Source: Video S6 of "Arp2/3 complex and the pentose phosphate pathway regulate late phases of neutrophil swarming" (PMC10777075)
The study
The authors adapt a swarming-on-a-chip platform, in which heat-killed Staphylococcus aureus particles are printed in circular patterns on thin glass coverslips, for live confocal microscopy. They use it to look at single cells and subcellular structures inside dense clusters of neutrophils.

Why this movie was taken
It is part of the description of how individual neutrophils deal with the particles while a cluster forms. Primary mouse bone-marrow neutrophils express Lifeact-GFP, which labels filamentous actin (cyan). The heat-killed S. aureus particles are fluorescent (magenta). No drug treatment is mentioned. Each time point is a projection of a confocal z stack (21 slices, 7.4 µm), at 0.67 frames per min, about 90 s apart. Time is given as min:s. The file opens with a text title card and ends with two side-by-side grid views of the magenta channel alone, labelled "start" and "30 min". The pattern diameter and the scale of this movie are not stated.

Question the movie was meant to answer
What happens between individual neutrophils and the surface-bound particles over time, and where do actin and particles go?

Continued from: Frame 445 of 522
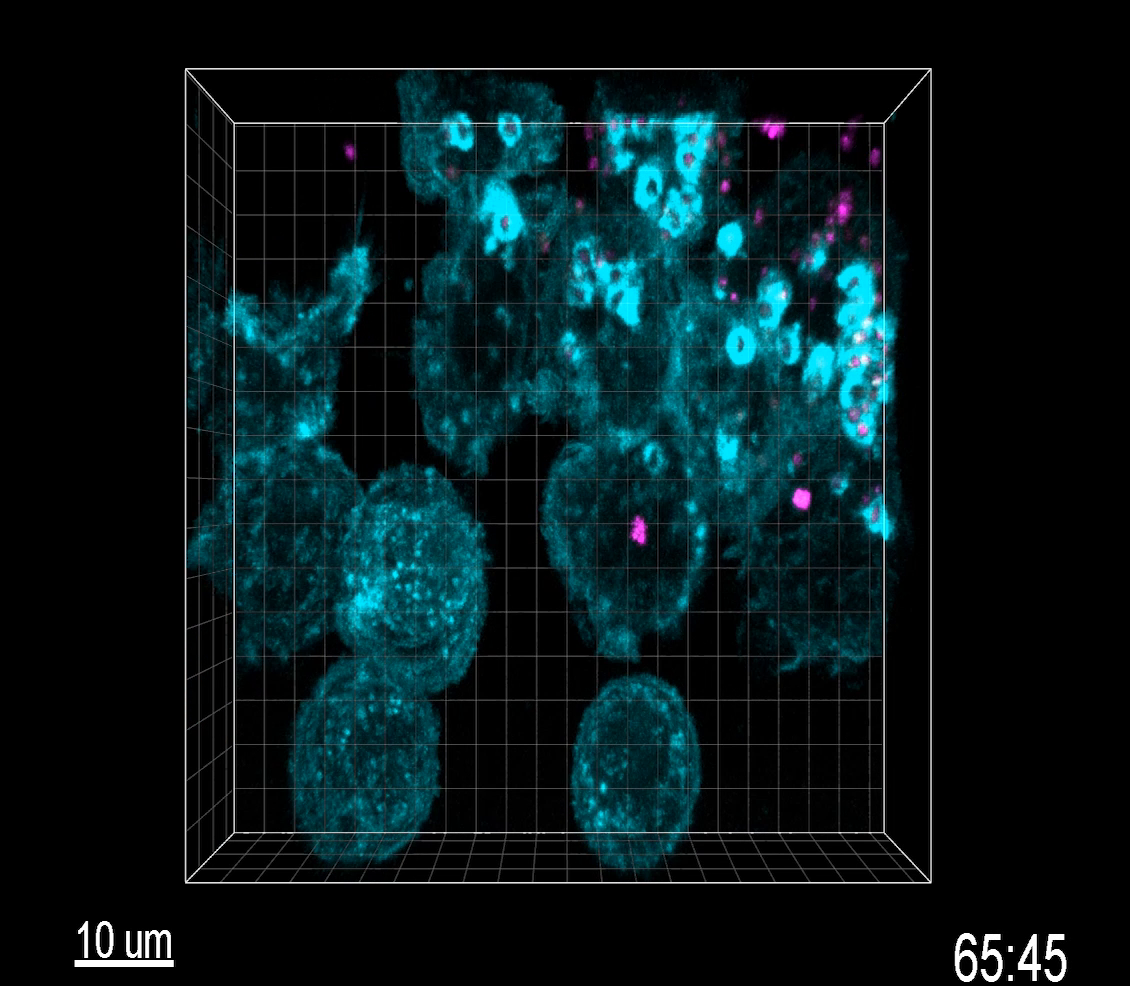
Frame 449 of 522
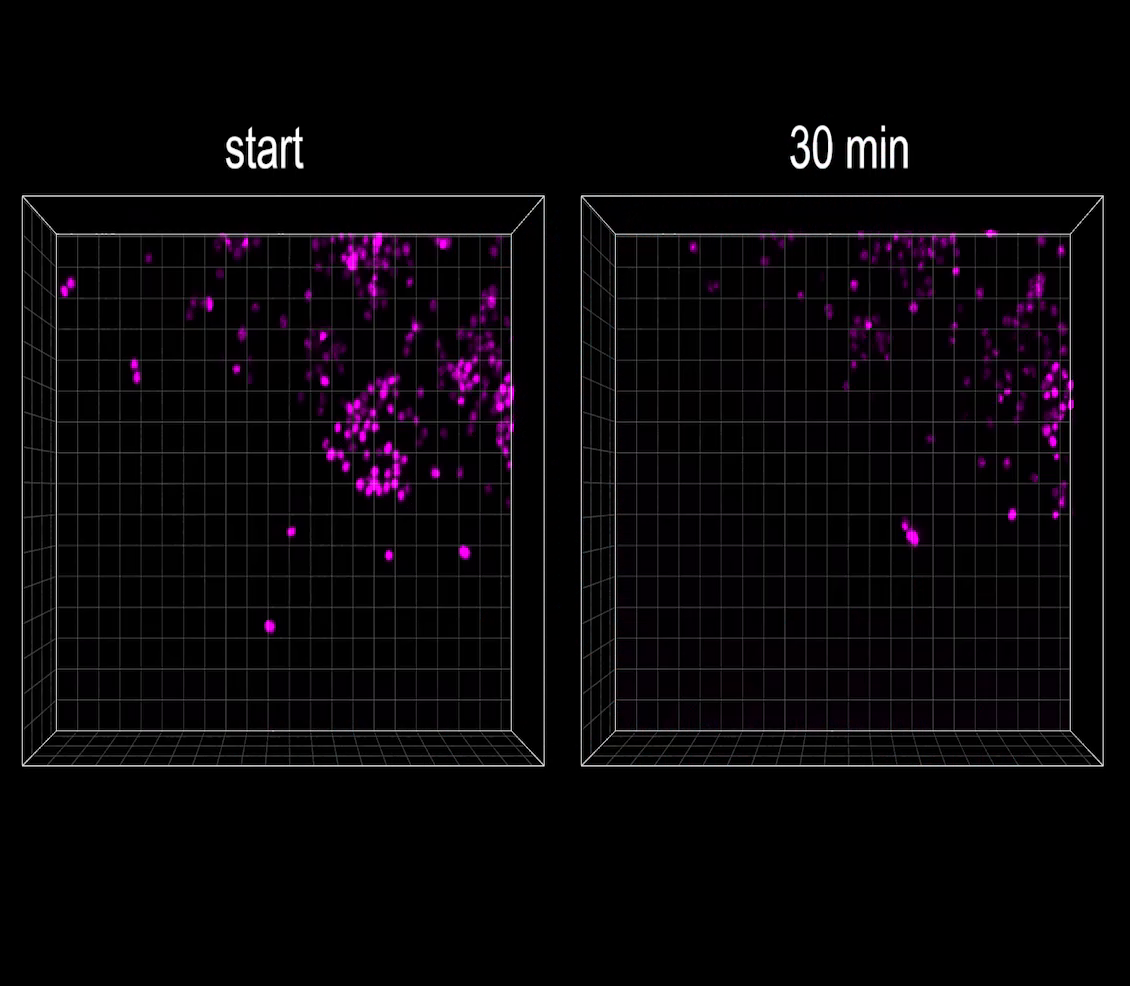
The neutrophils' strongest effect on the patch was local and fell on bacteria caged in actin. In the bacteria-only comparison, the crowded group at the near edge keeps only about 1% of its signal at 30 min, the far group about 30%, and the others about 60%. The first group is the one that was covered, then ringed in Lifeact, and faded from 6:06 to 12:13; the far group was covered later. Remaining groups keep their arrangement, so stage drift cannot explain the gap, and so uneven a loss is hard to blame on bleaching or focus.

The order suggests that enclosure comes first and signal loss follows within minutes. Most of the loss happened without visible displacement, so quenching, acidification or digestion of the label may account for much of it. The outlying targets did move with cells, but the few bright clumps under cells seem too few to hold the missing group. Removal out of the imaged volume remains possible.

At 67:16, Lifeact dots brighten in the clump-bearing cell and its neighbours as bacteria near the glass brighten too, so focus has probably returned to the undersides. The clump stays interior.

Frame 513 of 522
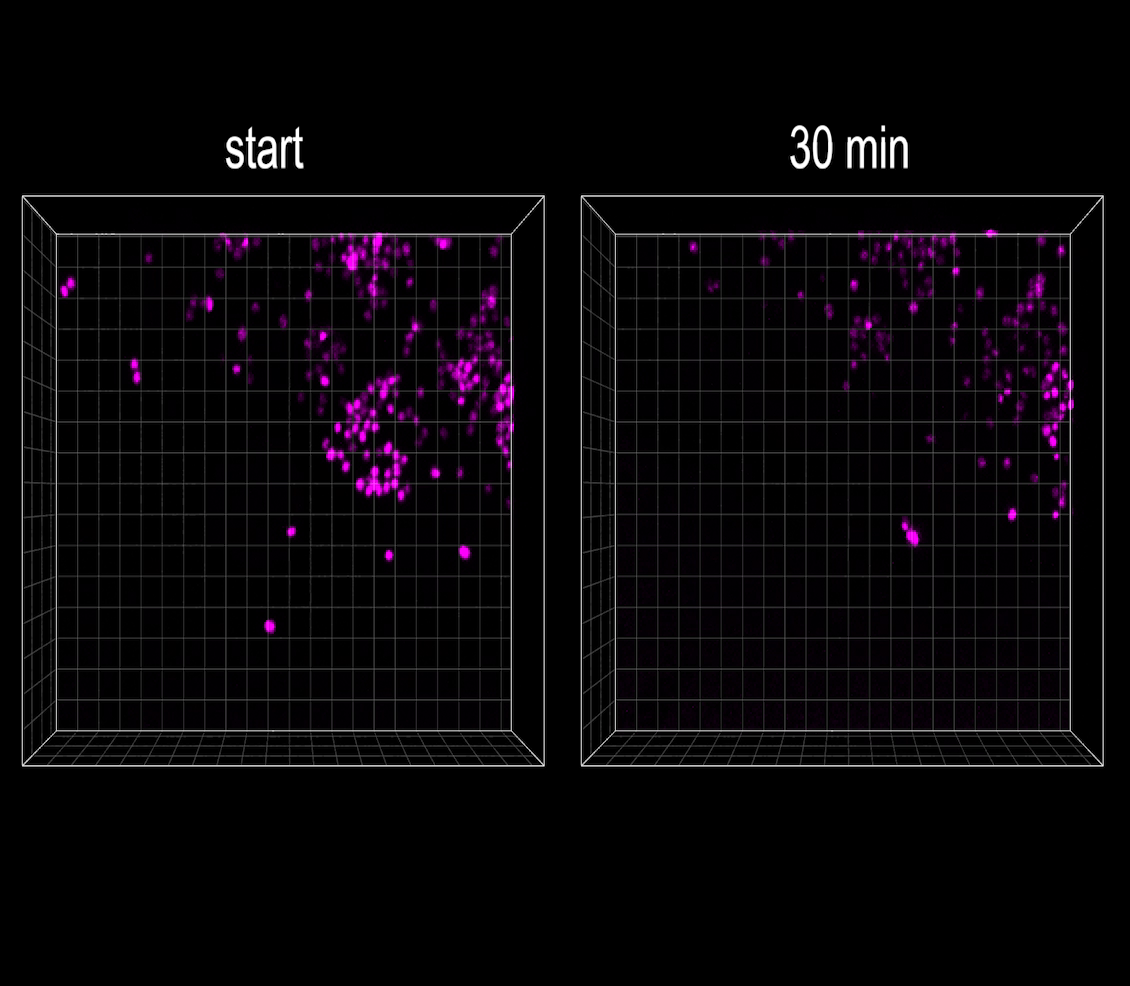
The system shows nothing new here: the same two bacteria-only views are held, so the stillness says nothing about whether clearance has stopped.

The comparison does support a selective effect of the neutrophils. The bright, crowded group near the patch edge is almost gone at 30 min, yet a neighbouring group that was already fainter at the start can still be made out. Uniform bleaching or defocus should have hidden the fainter group first. The view was taken before the focus rise at 32:05, and an isolated particle outside the honeycombs was about as bright then as in earlier frames, so defocus adds little.

The compact, multi-lobed clump outside the patch fits bacteria carried by a cell, as followed earlier. Overall, neutrophils seem to treat bacteria in two ways: they move isolated ones, whose actin coat soon falls away and whose label stays bright, and they cage crowded ones in lasting actin, where the label fades in place. Attachment strength, crowding or incomplete closure could each cause the difference. Digestion or killing cannot be judged, since the label is not a digestion probe and the particles were already dead.

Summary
Neutrophils use actin both to crawl and to surround bacteria, and must pull these particles off the glass to carry them away. They were already engaged at 0:00, then polarized and spread over the patch by 4:34. From 6:06 to 13:45 they wrapped single particles and small groups in Lifeact, shifted them by a few micrometres, then lost the coats. A thin cell carried an outlying clump about 7 µm between 13:45 and 16:50, and a clump moved about 5 µm inward between 59:39 and 65:45 without an actin coat.

The crowded bacteria behaved differently. Each group was covered by Lifeact, then lost its signal over several minutes with little displacement: the near group from 6:06 to 12:13, its neighbour mainly from 16:50 to 24:28, and the far group from about 22:54 to 33:37. Actin honeycombs and rings stayed, some for tens of minutes. An isolated particle stayed bright, so bleaching and focus are not the main cause. Outside, cells arrived, probed and left. Focus shifts, notably at 32:05, mimicked clearance.

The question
The movie answers partly. Neutrophils spread over bound bacteria and gather actin around them. Several isolated particles then move toward or with cells while Lifeact falls away, which supports uptake; sealed phagosomes are not shown. Frames 173–227 show this best (1:30–16:50), and frame 445 adds the inward-moving clump. Over the patch, actin remains around sites where bacteria fade, as at 10:42, 21:24 and 48:53 (frames 201, 247 and 367).

Frames 449 and 513 show the near group at about 1% of its starting signal by 30 min while other groups keep 30–60%. Fading in place suggests that the label was quenched or broken down, but export, deeper transport and true digestion remain possible. Swarm-wide behaviour cannot be judged from one edge.

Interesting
First, actin rings outlast their bacterial signal. At 10:42 the dark ring centres lie where bacteria were bright 3 min before, so the order, enclosure then fading, is fairly certain; the mechanism is not. Oxidants in phagosomes or tight cups could bleach the label, as they bleach GFP in engulfed *S. aureus* [PMC9900177]. Carried clumps stay bright, so being attached to a cell is not enough. An oxidant-resistant particle dye, NADPH oxidase inhibition, a membrane marker and an outside-only antibody would separate these.

Second, Lifeact dots about 1 µm wide, mostly without bacteria, appear near the patch by 21:24, are widespread from 36:38, and follow the glass focal plane. They may be podosome-like adhesions that help cells pull; I am moderately confident of their location, less of their identity. Vinculin imaging and traction measurements would test this.

Third, a ridged newcomer touched the cluster and left by 18:22, and another cell lost its ruffles between 48:53 and 56:34. Local stop signals or receptor desensitization might limit joining; this is speculative. Tracking many cells, with LTB4 receptor or GRK2 perturbation, would test it.

